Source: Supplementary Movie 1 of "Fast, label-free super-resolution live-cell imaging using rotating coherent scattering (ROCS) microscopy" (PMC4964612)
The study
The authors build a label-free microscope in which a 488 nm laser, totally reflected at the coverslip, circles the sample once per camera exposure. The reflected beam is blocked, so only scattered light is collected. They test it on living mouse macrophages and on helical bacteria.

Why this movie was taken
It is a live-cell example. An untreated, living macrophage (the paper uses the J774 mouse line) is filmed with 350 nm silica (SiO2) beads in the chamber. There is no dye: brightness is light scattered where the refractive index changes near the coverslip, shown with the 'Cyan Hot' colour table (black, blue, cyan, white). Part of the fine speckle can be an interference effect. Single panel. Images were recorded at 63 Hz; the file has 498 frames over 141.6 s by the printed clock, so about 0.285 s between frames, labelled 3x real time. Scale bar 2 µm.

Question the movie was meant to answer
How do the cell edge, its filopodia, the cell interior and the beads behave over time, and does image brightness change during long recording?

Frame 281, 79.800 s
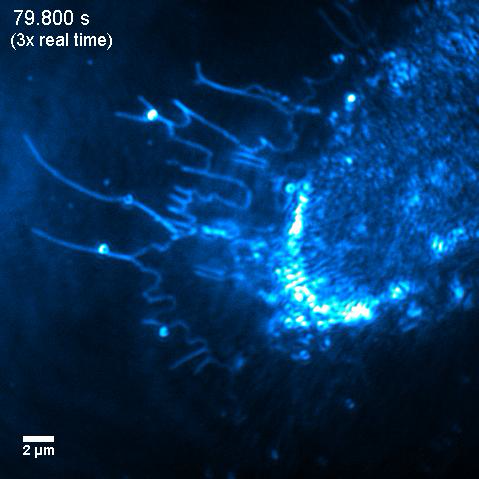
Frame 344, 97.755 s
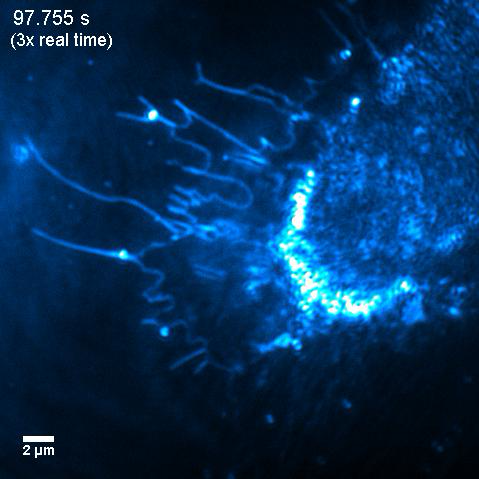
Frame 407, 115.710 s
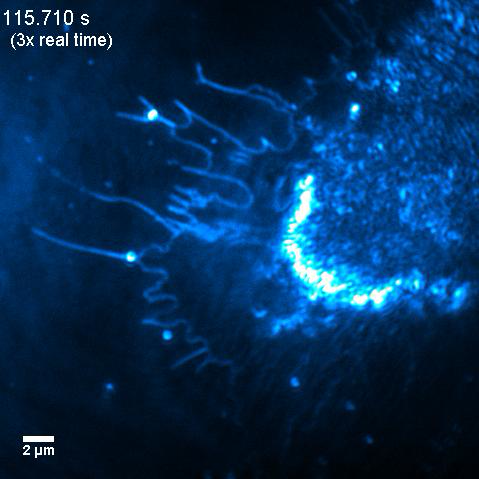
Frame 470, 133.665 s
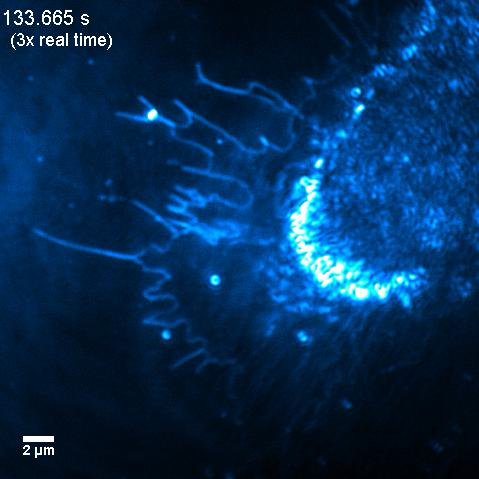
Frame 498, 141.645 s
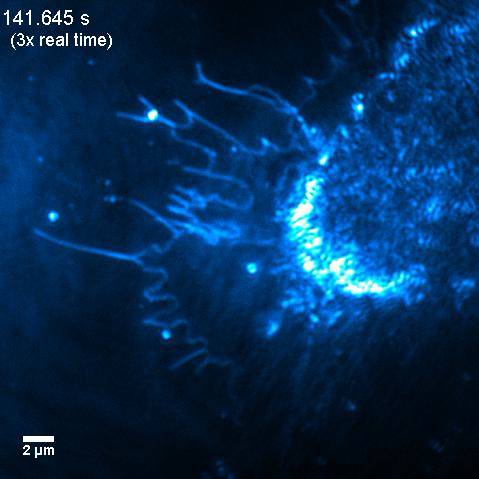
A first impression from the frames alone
A bead that crept for a minute jumps 4.4 µm in 1.4 s. Seen and measured in the notes: after creeping at about 0.1 µm/s, the bead makes three nearly collinear hops with a short pause, up to about 6 µm/s, across a zone with no visible process, and neither fork nor tip recoils. Established: rearward actin flow is far slower. Inference: release of a stretched membrane tether, a raised thread, or a fast motor pull could do it. Brief free diffusion followed by recapture must be tested, because the sequence is one event.

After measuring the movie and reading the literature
A bead darts along an unseen straight line
A glass bead that had wandered slowly along a thin macrophage protrusion left its end and travelled about 4.6 micrometres towards the cell in under two seconds, along a straight line with nothing visible on it; the paper already plots this event, and its cause is not settled.

Against the finding first: this is 1 event, it is already in the paper, the raw 63 Hz frames are not available, and no guide for the motion can be seen. The cause is therefore untested.

What is seen. A 350 nm bead wandered for two minutes along a filopodium, mostly along its axis, then left the fork. It made two hops of 1.62 and 1.15 µm, paused for two intervals, and hopped 1.45 µm more: 4.59 µm in 1.71 s. Only one bead is present and the fork empties. The clock runs evenly and three reference beads did not shift.

Was it just diffusion? Speed alone cannot say: 16 hand-linked free-bead steps in this movie span 0.65-2.45 µm, and 7 tracks in Movie 3 contain moves over 1 µm in 0.27 s. But three tests oppose it. First, the hops align within about 2°; length and alignment within 10° together have a chance of at most 5e-4, though chosen after the fact. Second, brightness varied by 3% during the jump, against 29% among 23 free-bead sightings, so the bead stayed near the glass when sampled. Third and strongest, the paper's own time projection, Figure S5e, contains in-between images and shows a continuous straight band about one bead wide, where the movie frames give separate spots. Free paths with D of 0.6 µm²/s or more would almost never stay within 0.25 µm of the line. This made me reverse my earlier view. Guided motion is now favoured at about 80%, free diffusion at about 12%. The weak point is that the paper does not say which frames it projected and the band is saturated.

What guided it is unknown. No line appears in averaged frames, although the same measure finds the shaft easily. A single free recoil does not fit the pause. Steady actin flow at the 135-390 nm/s reported on the filopodium is too slow. A tether pulling in stick-slip steps, a fast pull by motors, or sliding along a remnant of the retracted sheet all remain open.

In print: Supplementary Text 7 and Figure S5c-g follow this same bead, give 6.75 µm/s, and credit a backbone reaching into the cell while calling the controlling mechanisms unclear. What remains new is small: the stop-and-go timing, a diffusion check the text lacks, and an apparent 1.4-fold scale-bar mismatch in S5f (rough) that would lower the quoted speed. The nearest later paper opened, PMC8975811, reports filopodial backflow up to 5 µm/s after latrunculin, but no such bead jump in the passages read. Raw frames and a membrane label would decide.

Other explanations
Within the 80%, not separable here: (a) pull by a tether or a contracting remnant. For: cellward; a sheet had covered this zone earlier (overview stills). Against a single free recoil: a dwell of two intervals between hops. (b) Actin backbone pulled by myosin, the paper's reading. For: straight, cellward. Against: far above the 135-390 nm/s the paper gives on the filopodium, pauses. (c) Passive one-dimensional sliding on a hidden thread. For: it diffused along the visible shaft before. Against: that D was only 0.06-0.10, too slow for 4.6 µm in 1.7 s (inference). 
Other rivals: free two-dimensional diffusion with recapture, about 12%. For: step size, Movie 3 hops, the 64 ms displacement (0.432 µm, against 0.39 µm rms at D = 0.6, arithmetic). Against: straight S5e band, collinearity, brightness. Local flow or stage movement, about 5%: three reference beads did not shift, but no bead lay on the path. Second bead swapped in, about 1%: against, checks and the continuous band. Laser pushing, about 2%: untested; the beam circles each exposure.

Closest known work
PMC4964612 (opened): the same event, plotted and read as active transport. What is left: the stop-and-go timing, the check against free diffusion, the scale-bar mismatch. PMC8975811 (opened, bead and filopodium passages): nearest later work, ROCS of J774 cells; bound 100 nm beads fluctuate thermally and bind tighter; actin backflow along a filopodium up to 5 µm/s after latrunculin, and LecA stop-and-go motion up to 4.3 µm/s in lung cells. Same: similar speeds; different: no bead leaving a filopodium in the passages read. PMC2518865 (opened, passages): virus particles on filopodia diffuse or move directedly at actin-flow rates; no such jump in the passages read. Kohler & Rohrbach 2015: not opened, known only through the supplement (1 µm beads, up to 120 nm/s).

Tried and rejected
My first conclusion, detachment with free near-wall diffusion at 60%, is dropped: the brightness, alignment and S5e straightness tests went against it. Tracker with small radius jumped to a filopodium bend, redone. A lower-left reference track begun at wrong coordinates was discarded. Automatic free-bead linking was swamped by flicker; hand-linked instead. A check failed with a coding error, rerun as 40. Faint-thread search: none found, shaft as positive control. Tether-recoil literature search: nothing relevant. Free-bead turning angles were 10° or less in 1 of 9, so near-straight pairs do occur by chance.

